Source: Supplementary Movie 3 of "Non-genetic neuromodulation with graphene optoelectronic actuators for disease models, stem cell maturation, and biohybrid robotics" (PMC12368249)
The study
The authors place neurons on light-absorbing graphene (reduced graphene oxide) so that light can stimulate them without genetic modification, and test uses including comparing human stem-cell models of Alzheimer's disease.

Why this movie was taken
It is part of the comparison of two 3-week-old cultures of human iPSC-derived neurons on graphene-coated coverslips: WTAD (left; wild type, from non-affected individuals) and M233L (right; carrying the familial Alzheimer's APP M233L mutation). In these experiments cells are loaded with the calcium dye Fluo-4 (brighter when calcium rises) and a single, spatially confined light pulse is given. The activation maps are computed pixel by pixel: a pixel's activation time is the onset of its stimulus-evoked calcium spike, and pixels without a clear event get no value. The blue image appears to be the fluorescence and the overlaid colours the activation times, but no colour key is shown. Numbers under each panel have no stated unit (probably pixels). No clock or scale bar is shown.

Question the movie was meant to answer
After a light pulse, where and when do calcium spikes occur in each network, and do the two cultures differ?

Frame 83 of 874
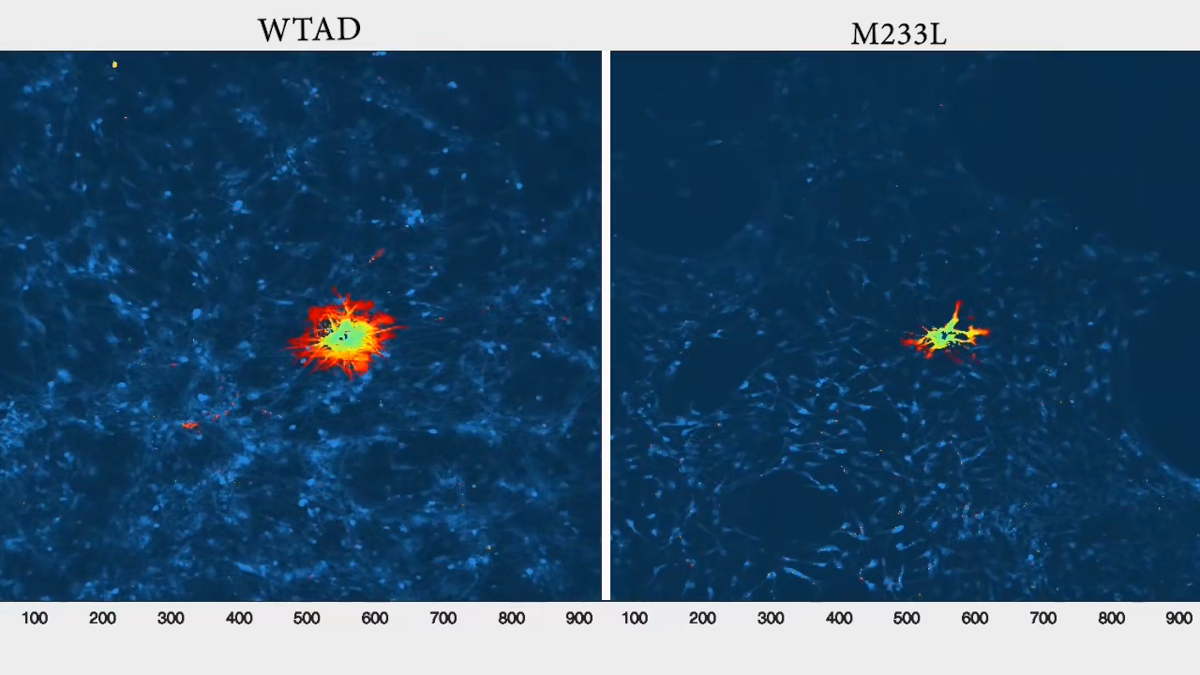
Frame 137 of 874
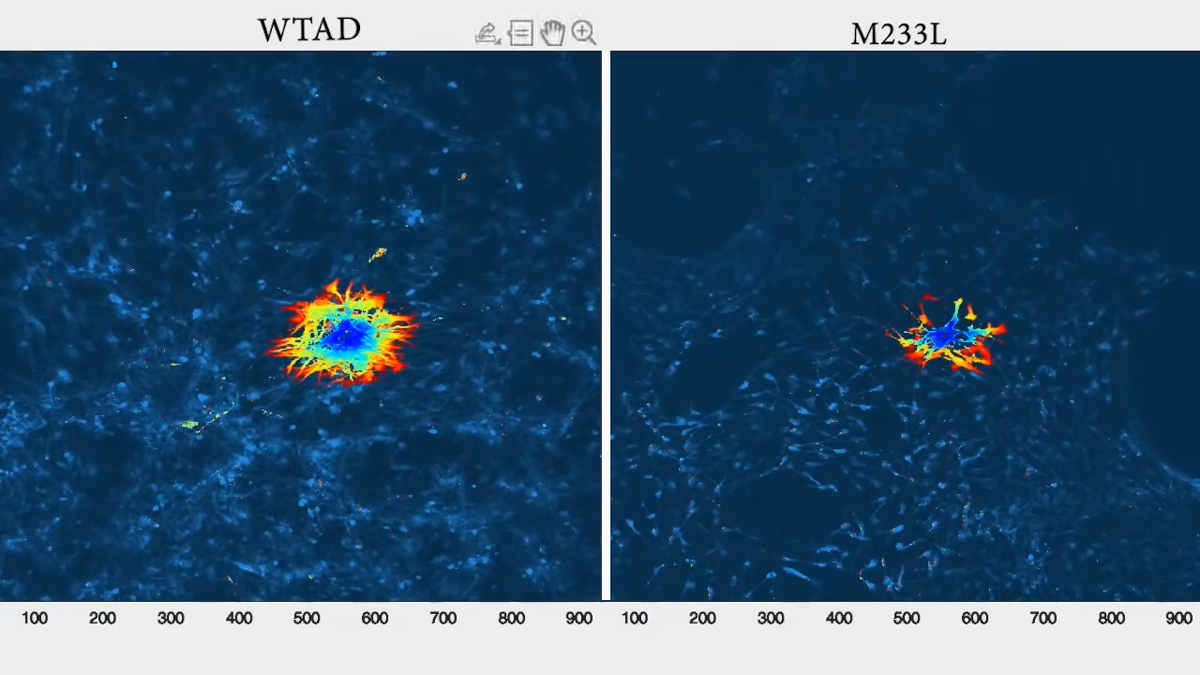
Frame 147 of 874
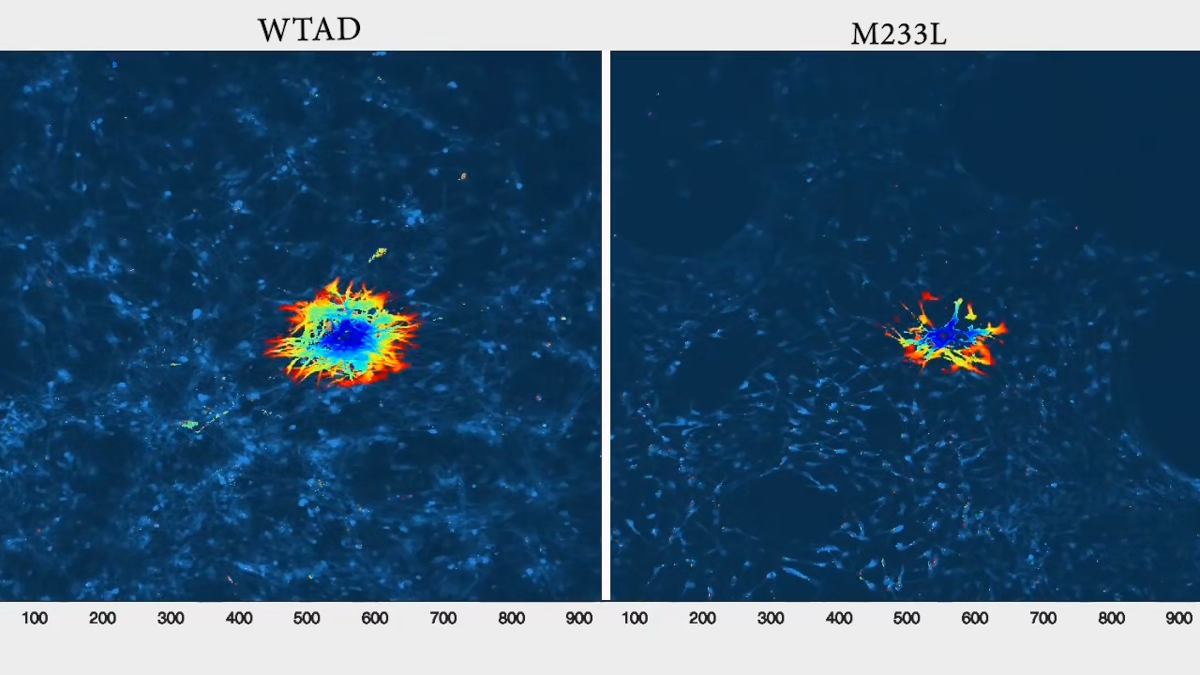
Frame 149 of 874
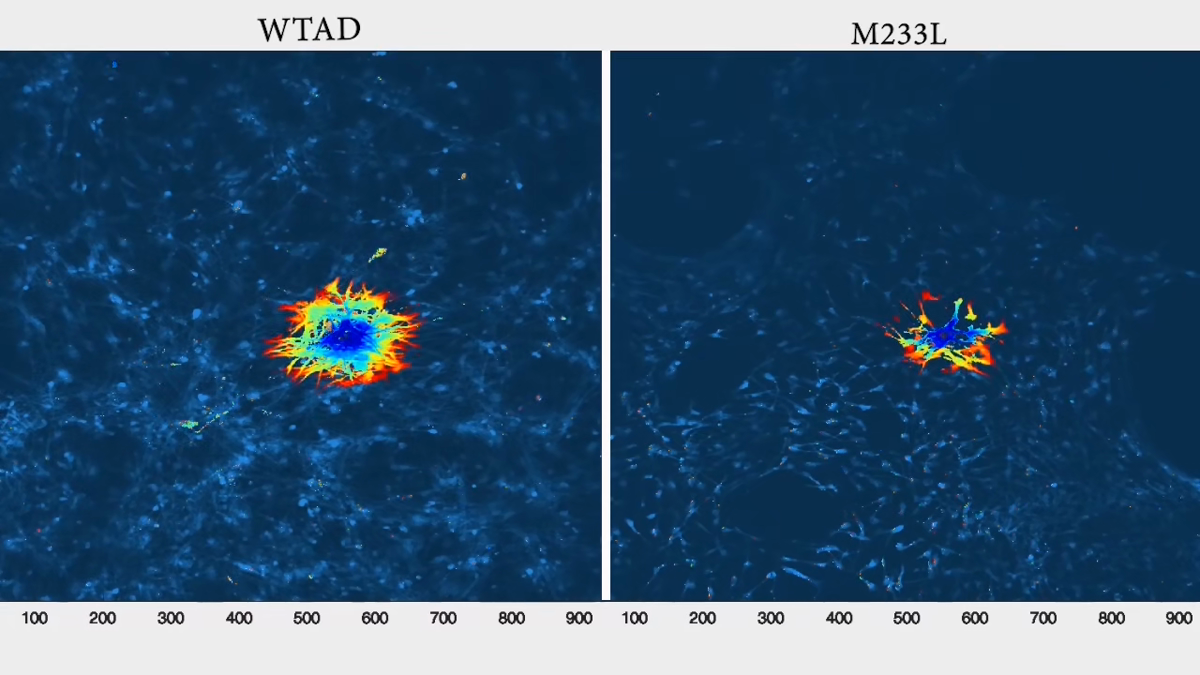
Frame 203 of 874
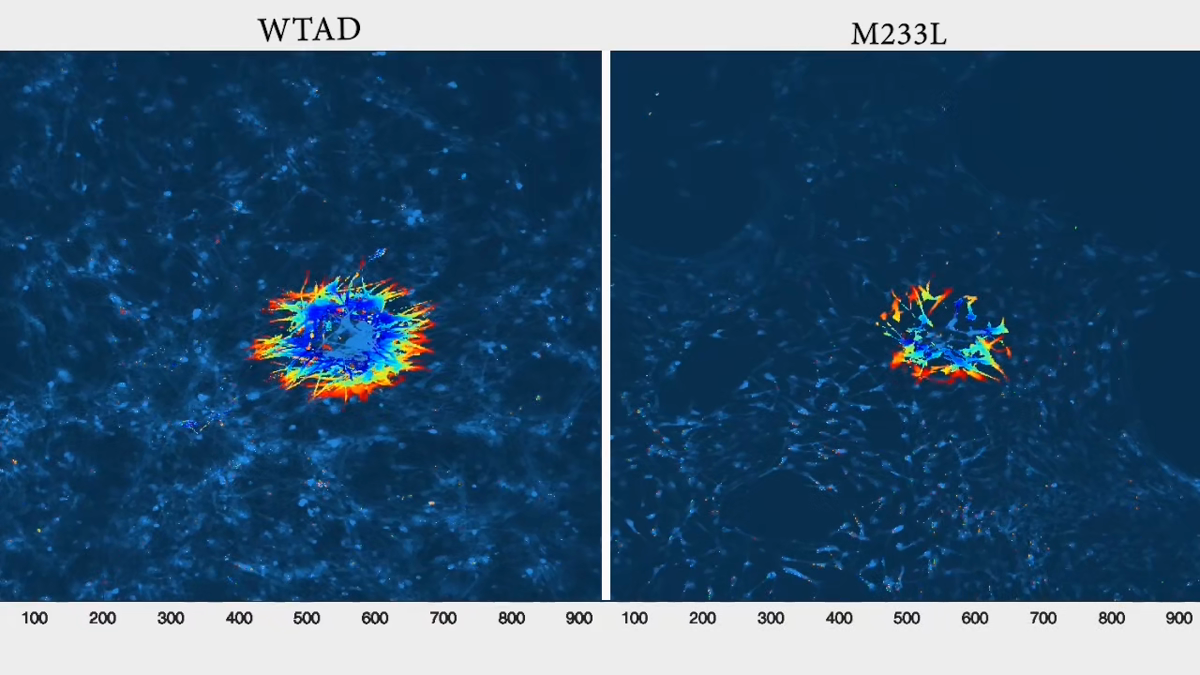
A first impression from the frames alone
Two remote WTAD sites seem to fire repeatedly, at times in the same interval as each other. Seen: the same small upper-right spot appears with a recent onset, ages and disappears several times. Fresh or early-age values first appear between about frames 83-125, 274-299, 398-448 and 601-647. The lower-right spot also recurs in one place, with fresh values near frames 149-199, 398-448, 601-647 and 771-796. The wave front reaches neither site. The notes treated such spots as isolated single events. Inference: these may be spontaneously oscillating cells (pacemaker-like neurons or glia) spaced roughly 130-250 frames apart. Their shared windows near frames 398-448 and 601-647 could mean long-range coupling, a global disturbance, or chance. If real, they give an internal measure of spontaneous activity that should be subtracted from the evoked response, and they show that distant cells can fire without starting a wave.

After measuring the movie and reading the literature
Two distant cells flash repeatedly outside the wave
In one young human neuron culture, 2 of 112 spots outside the light-triggered calcium wave are marked as firing about four times each, but whether they fire by themselves cannot be tested in this movie because it shows no time before the light pulse.

What cannot be tested comes first. Movie 3 starts at about the pulse and shows coloured event times, not raw calcium traces. Whether any cell in it fires spontaneously cannot be decided from this file.

What is seen is this. A wave spreads from the stimulated point in the healthy culture. Two fixed, cell-sized spots about 400 um away are marked again and again: the upper near frames 95, 279, 421 and 621, the lower near 163, 411, by 601, and 779, with a weak event near 297. Of 112 remote sites in that culture, 85 fire once and only these two fire four times; none of 127 in the mutant exceeds two. That is one field per genotype, so it says nothing about the mutation. At their first events the coloured patch was still more than 200 um away, though it came within 78 um of the lower spot by its last event. The two spots are not unusual in size or brightness among remote sites.

The proposed link between them fails. The coincidence has p = 0.045 under circular shifts, for a pair picked because it coincided, and one shared time is distorted by a video refresh at frame 601. A steady rhythm is not shown once a dead time is allowed.

Movie 2 offers an indirect test. It is raw fluorescence of another 3-week-old field. The centre jumps at frame 117, which I take as the pulse. Distant neurites brighten from frame 93, 11-13 standard deviations above baseline, and that patch is active again later. Only 4 of 2,201 remote tiles did so, three of them in one patch, so this is rare and seen in one field. That the two cells in Movie 3 behave likewise is inference. Detector output without a transient and repeated evoked firing both remain possible, and the published traces in Fig. 4c look flat before light. I put spontaneous firing at about 55%.

The paper states that 3-week-old neurons show no spontaneous calcium spiking. Its Fig. 4g colours small dots at both positions as multiple spikes, without comment. Spontaneous transients at about three weeks are known in human stem-cell midbrain neurons and sparsely in enteric ones, and Fluo-4 can provoke spikes. The biology is ordinary. What is left is a caution: a few spikes outside the wave may not be evoked. The effect on the paper's maps is probably small, because most repeated spikes lie in the central patch.

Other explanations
1. Detector output without a real transient: about 20%. For: spikes are minima of a Hilbert phase; my noise simulation gave 12-36 minima per 874-frame trace (settings guessed, so not the paper's rate); most remote sites are single events spread evenly in time; no lasting fluorescence change at UR. Against: many pixels of one cell change together, four times.
2. Pulse-evoked repeated firing through long fibres: about 18%. For: the paper reads multiple spikes this way; no pre-pulse time in Movie 3. Against: the two first events are 68 frames apart, and events continue to the end. Not excluded.
3. Debris, focus change, hot pixel or other: about 7%. Against: static body, no drift, no matching panel-wide change.
4. Dye-provoked spiking (PMC2835761): one possible cause within the best reading, not separable here.
5. Coupling between the two cells: under 5%; chance, similar intervals and one keyframe-set time are enough.

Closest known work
Nearest: PMC4379917 (opened, passages): about 20% of human stem-cell-derived midbrain neurons show regular spontaneous calcium rises from day 20, 3.3 per min. Same: recurring single-cell transients at about 3 weeks. Differs: cell type, no graphene, light pulse or wave.
PMC13385724 (opened, passages): hiPSC enteric neurons with Fluo-4; few cells oscillate at day 22 and very few recur. Same: sparse activity at 3 weeks. Differs: enteric lineage.
PMC2835761 (opened, passages): Fluo-4 loading provokes spikes in about 18% of rat SCN cells. Offers the dye as cause.
PMC12368249 (source, opened): counts these spikes in Fig. 4g but states no spontaneous activity.
PMC9901579 (abstract only): Hilbert-phase activation timing in heart mapping; a lead only.
Left as new: only that this graphene data set contains 2 recurring remote sites, and one field with pre-pulse activity, that its text does not mention.

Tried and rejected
Coupling: four nearest-event pairs, chosen after the fact, one time set by a keyframe. Pacemaker rhythm: not established once a dead time is allowed. Global disturbance: pooled remote WTAD events show no common burst. Cell-size argument for UR and LR being special: dropped, because larger single-event sites exist. Colour rise after frame 600 in a lower-right background box: likely overlay or front approach, not tested further. Movie 1: tile events follow repeated flashes. A WTAD-versus-M233L difference in remote recurrence (5 of 112 against 0 of 127 with three or more) is one field each and the fields differ in cell density and brightness, so no genotype claim.

